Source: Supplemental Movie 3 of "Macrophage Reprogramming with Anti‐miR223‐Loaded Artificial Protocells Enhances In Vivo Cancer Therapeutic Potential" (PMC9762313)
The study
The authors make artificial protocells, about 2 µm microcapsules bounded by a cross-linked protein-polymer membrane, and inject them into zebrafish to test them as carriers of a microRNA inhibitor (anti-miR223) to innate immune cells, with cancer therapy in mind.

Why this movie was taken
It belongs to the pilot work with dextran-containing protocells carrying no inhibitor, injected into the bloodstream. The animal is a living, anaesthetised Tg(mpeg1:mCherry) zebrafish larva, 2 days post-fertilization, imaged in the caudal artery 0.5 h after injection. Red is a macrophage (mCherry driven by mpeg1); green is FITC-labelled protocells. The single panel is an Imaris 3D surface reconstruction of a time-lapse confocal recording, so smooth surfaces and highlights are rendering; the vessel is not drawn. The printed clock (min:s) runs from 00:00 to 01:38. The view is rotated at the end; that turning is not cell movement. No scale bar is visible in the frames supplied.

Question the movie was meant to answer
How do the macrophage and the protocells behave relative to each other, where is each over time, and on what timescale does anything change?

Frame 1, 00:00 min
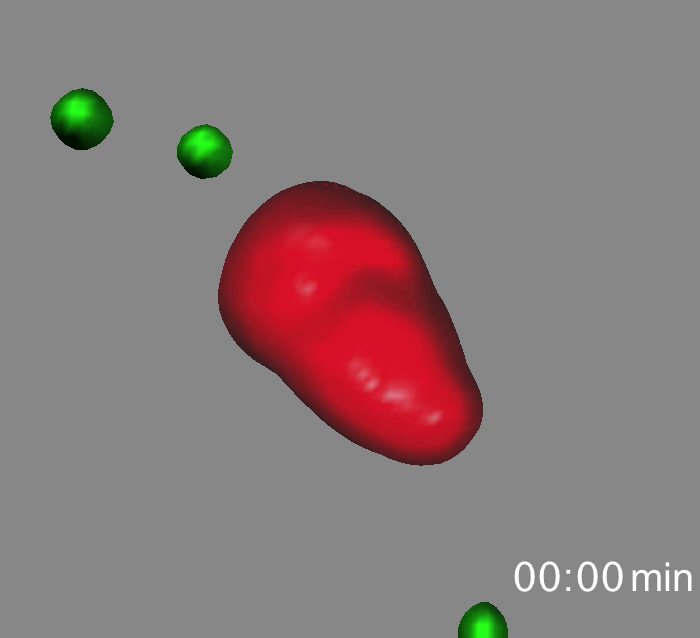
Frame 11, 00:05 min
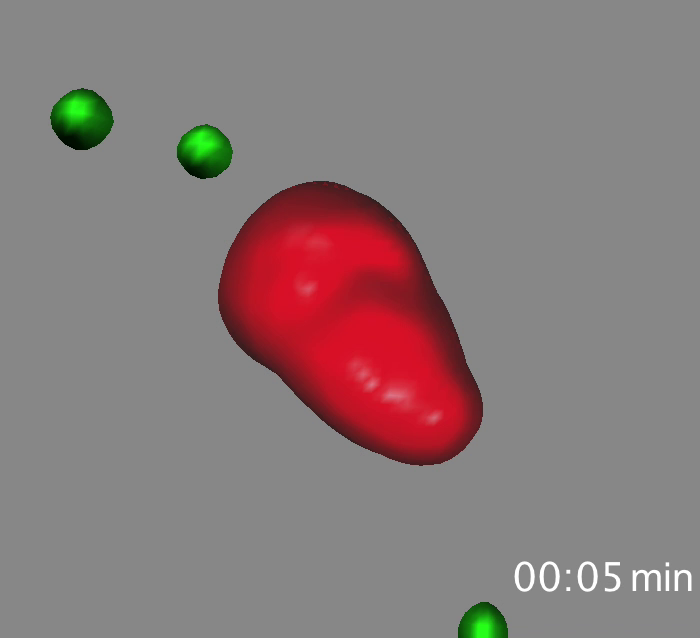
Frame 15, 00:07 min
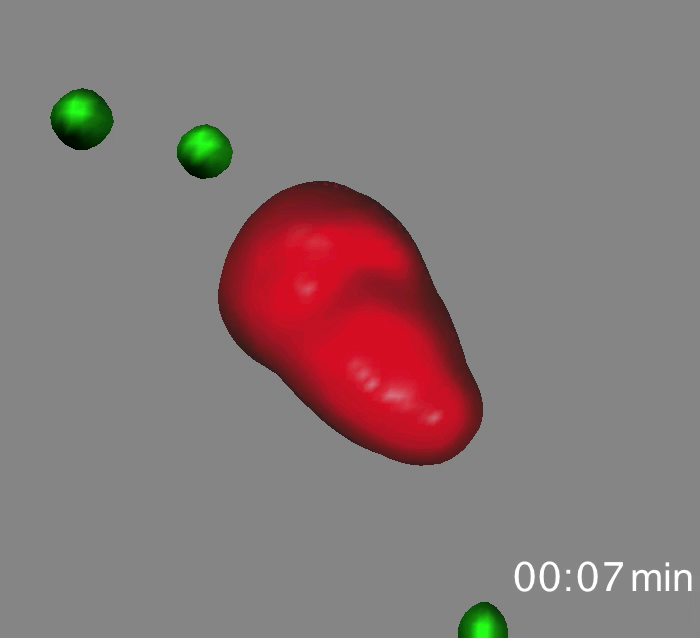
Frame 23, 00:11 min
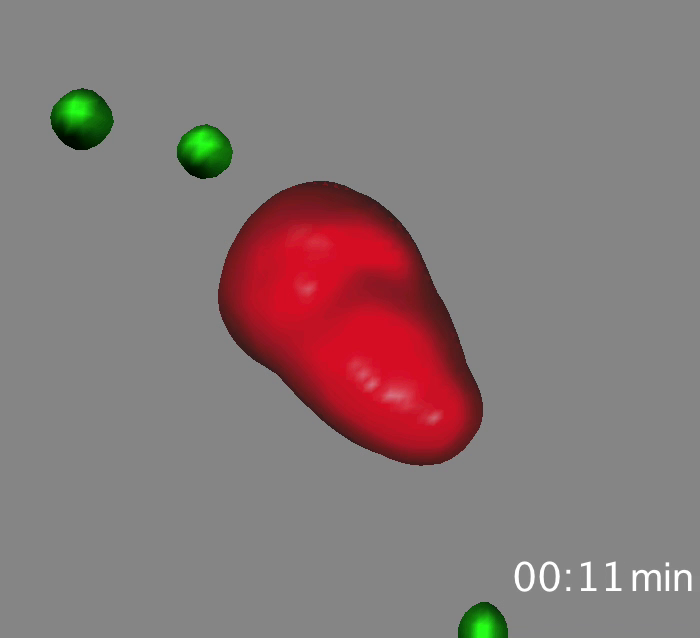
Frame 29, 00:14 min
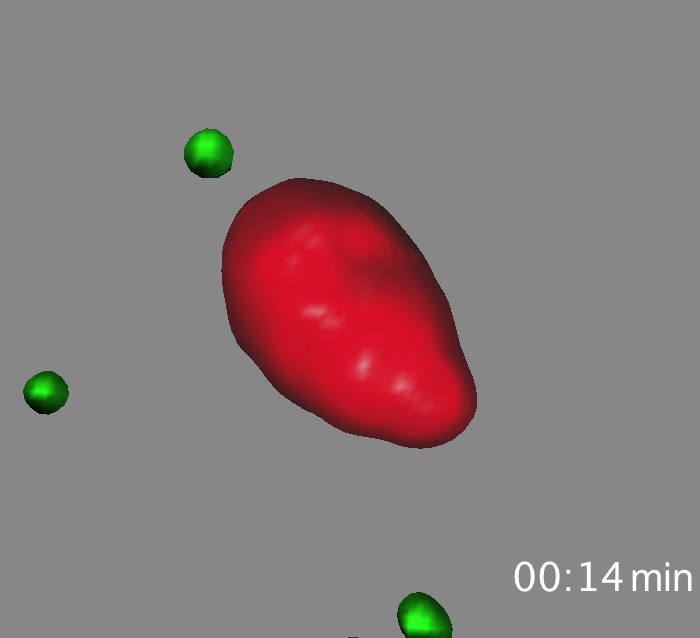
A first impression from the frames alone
The macrophage front steps toward one stationary protocell before any visible contact. Seen: in the first five distinct volumes the projected gap is about 1.9, 1.3, 0.9, 0.9 and under 0.1 µm (taking a capsule as 2 µm), then the two overlap at 01:10. The capsule stays within a few tenths of a micrometre through 00:56, so the cell closes the distance. Known: macrophages usually bind particles by direct receptor contact, and thin filopodia can search several micrometres ahead. Inference: unresolved filopodia removed by surface smoothing, an earlier touch, or a local cue from the capsule or the endothelium beneath it could guide the front. Chance migration along the vessel wall would also do, since this is one cell and one target.

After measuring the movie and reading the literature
Macrophage had already touched the capsule once
In one zebrafish macrophage that seemed to reach for a stuck capsule before touching it, a longer recording of the same event shows the cell edge meeting that capsule in projection, backing off, and then returning to engulf it.

What is missing comes first. This is one macrophage, one capsule and one uptake. Whether fronts turn toward held capsules more often than chance cannot be tested here, and every distance is projected.

Within Movie S3 the reader's measurement is right. The gap falls from 49.5 to 35, 24, 23 and 1.4 px, then the two overlap, while the capsule moves at most about 0.3 µm. On the paper's 5 µm bar this is about 2.5 to 0.1 µm. The cell closes the distance. Only 0.35% of positions around the cell were approached as much. That favours directed movement, but the target lies on the cell's long axis and the front keeps going that way after uptake, so it does not show sensing.

The phrase that fails is 'before any visible contact'. Movie S3 is an excerpt of the third arrowed uptake in Movie S5. Eight silhouettes align best with S5 frames 2316-2526. As a separate check, 8 of 11 transient capsules fall in place at that offset, against at most 5 of 11 at any other. S5 begins earlier. In the two volumes before the capsule is seen, the front already lies 0.7-1.4 µm from its future site. The capsule appears with the cell drawn back about 5 µm. The front advances and the edges meet at frame 2256, withdraw to about 3 µm at frame 2316, where Movie S3 starts, then advance again to engulf. At 2256 the red signal runs unbroken from capsule to cell (minimum 72; 77 once inside), and falls to 6 at 2316.

The simplest account is a front that extends and withdraws along one axis and takes the capsule on a later pass. The cause of that cycle is untested. A tether or priming left by the first meeting is possible; sensing at a distance is not excluded but not needed.

Limits: raw and rendered edges differ by up to 0.7 µm, three transient capsules do not match, drift reaches 2.8 px late in S5, and the tip mesh is ragged.

By eye, cells in the two other arrowed S5 events also extend to or around held capsules, but the authors chose these. In Movie S11 the capsule moves instead.

The paper text read reports uptake in under 30 s, and Figure 2G starts at near-contact; Figures S4 and S5 do not show the approach. Matched volumes are 14 s apart in S3 but 9 s in S5, leaving that time uncertain. Nearest opened work is PMC5938291, where macrophages probe blood and capture particles.

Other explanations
1. The first meeting biased the return through receptors or a thin tether. For: projected contact precedes the return; in S5 event 1 a dim arm closes round a held capsule, so processes that smoothing could erase exist. Against: the front was at the site before the capsule; the capsule is not drawn to the cell; red between them falls to 6 or less at 2316 and 2346, though a thin tether could be invisible. About 30%; compatible with the best explanation.
2. Sensing at a distance. For: ring test. Against: target lies on the cell's long axis; earlier visit and contact make sensing unnecessary. About 5-8%, not excluded.
3. Vessel geometry or flow sets the axis. For: same axis before and after the capsule. Untested, vessel not drawn. About 40%; compatible with the best explanation.
4. Rendering artefact makes the advance. For: ragged mesh; rendered gap is smaller than raw at frame 113/S5 2436. Against: raw S5 shows the same overall advance. About 5%.

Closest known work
Nearest: PMC5938291 (opened). Mouse islet macrophages constantly extend and retract filopodia, reach into the vessel lumen, and touch and capture blood-borne particles. Same: probing that meets particles in blood. Differs: anchored tissue macrophages, thin filopodia, 50 nm particles. Left as new: one whole-front touch, retreat and return to a single held 2 µm capsule, in 1 event; I did not see this in the passages read.
PMC7262594 (opened): Drosophila macrophages move toward and envelop corpses by lamellipod or reach with accurately aimed filopods. Differs: apoptotic targets, fly tissue.
PMC7371701 (opened): cationic liposomes as immobile puncta on vessel walls of 2 dpf zebrafish; particle uptake by blood-resident macrophages. No front tracking.
PMC9762313 (source, opened): same event, uptake only.
PMC6032007, PMC9525399: search entries only, not opened.

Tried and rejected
- Random-target ring test: 0.35%, rejected as evidence for sensing because the cell is polarised on that axis.
- First silhouette match hit its scale limit; redone in a check. A check's match printed nothing.
- Held-capsule match as evidence for the S3-S5 offset: uninformative, since 7 of 7 hits occur at several offsets; transient capsules used instead.
- Peak tracking of the capsule jumped at 1956 and 2466; fixed site used.
- Two montages were blank from a plotting error.

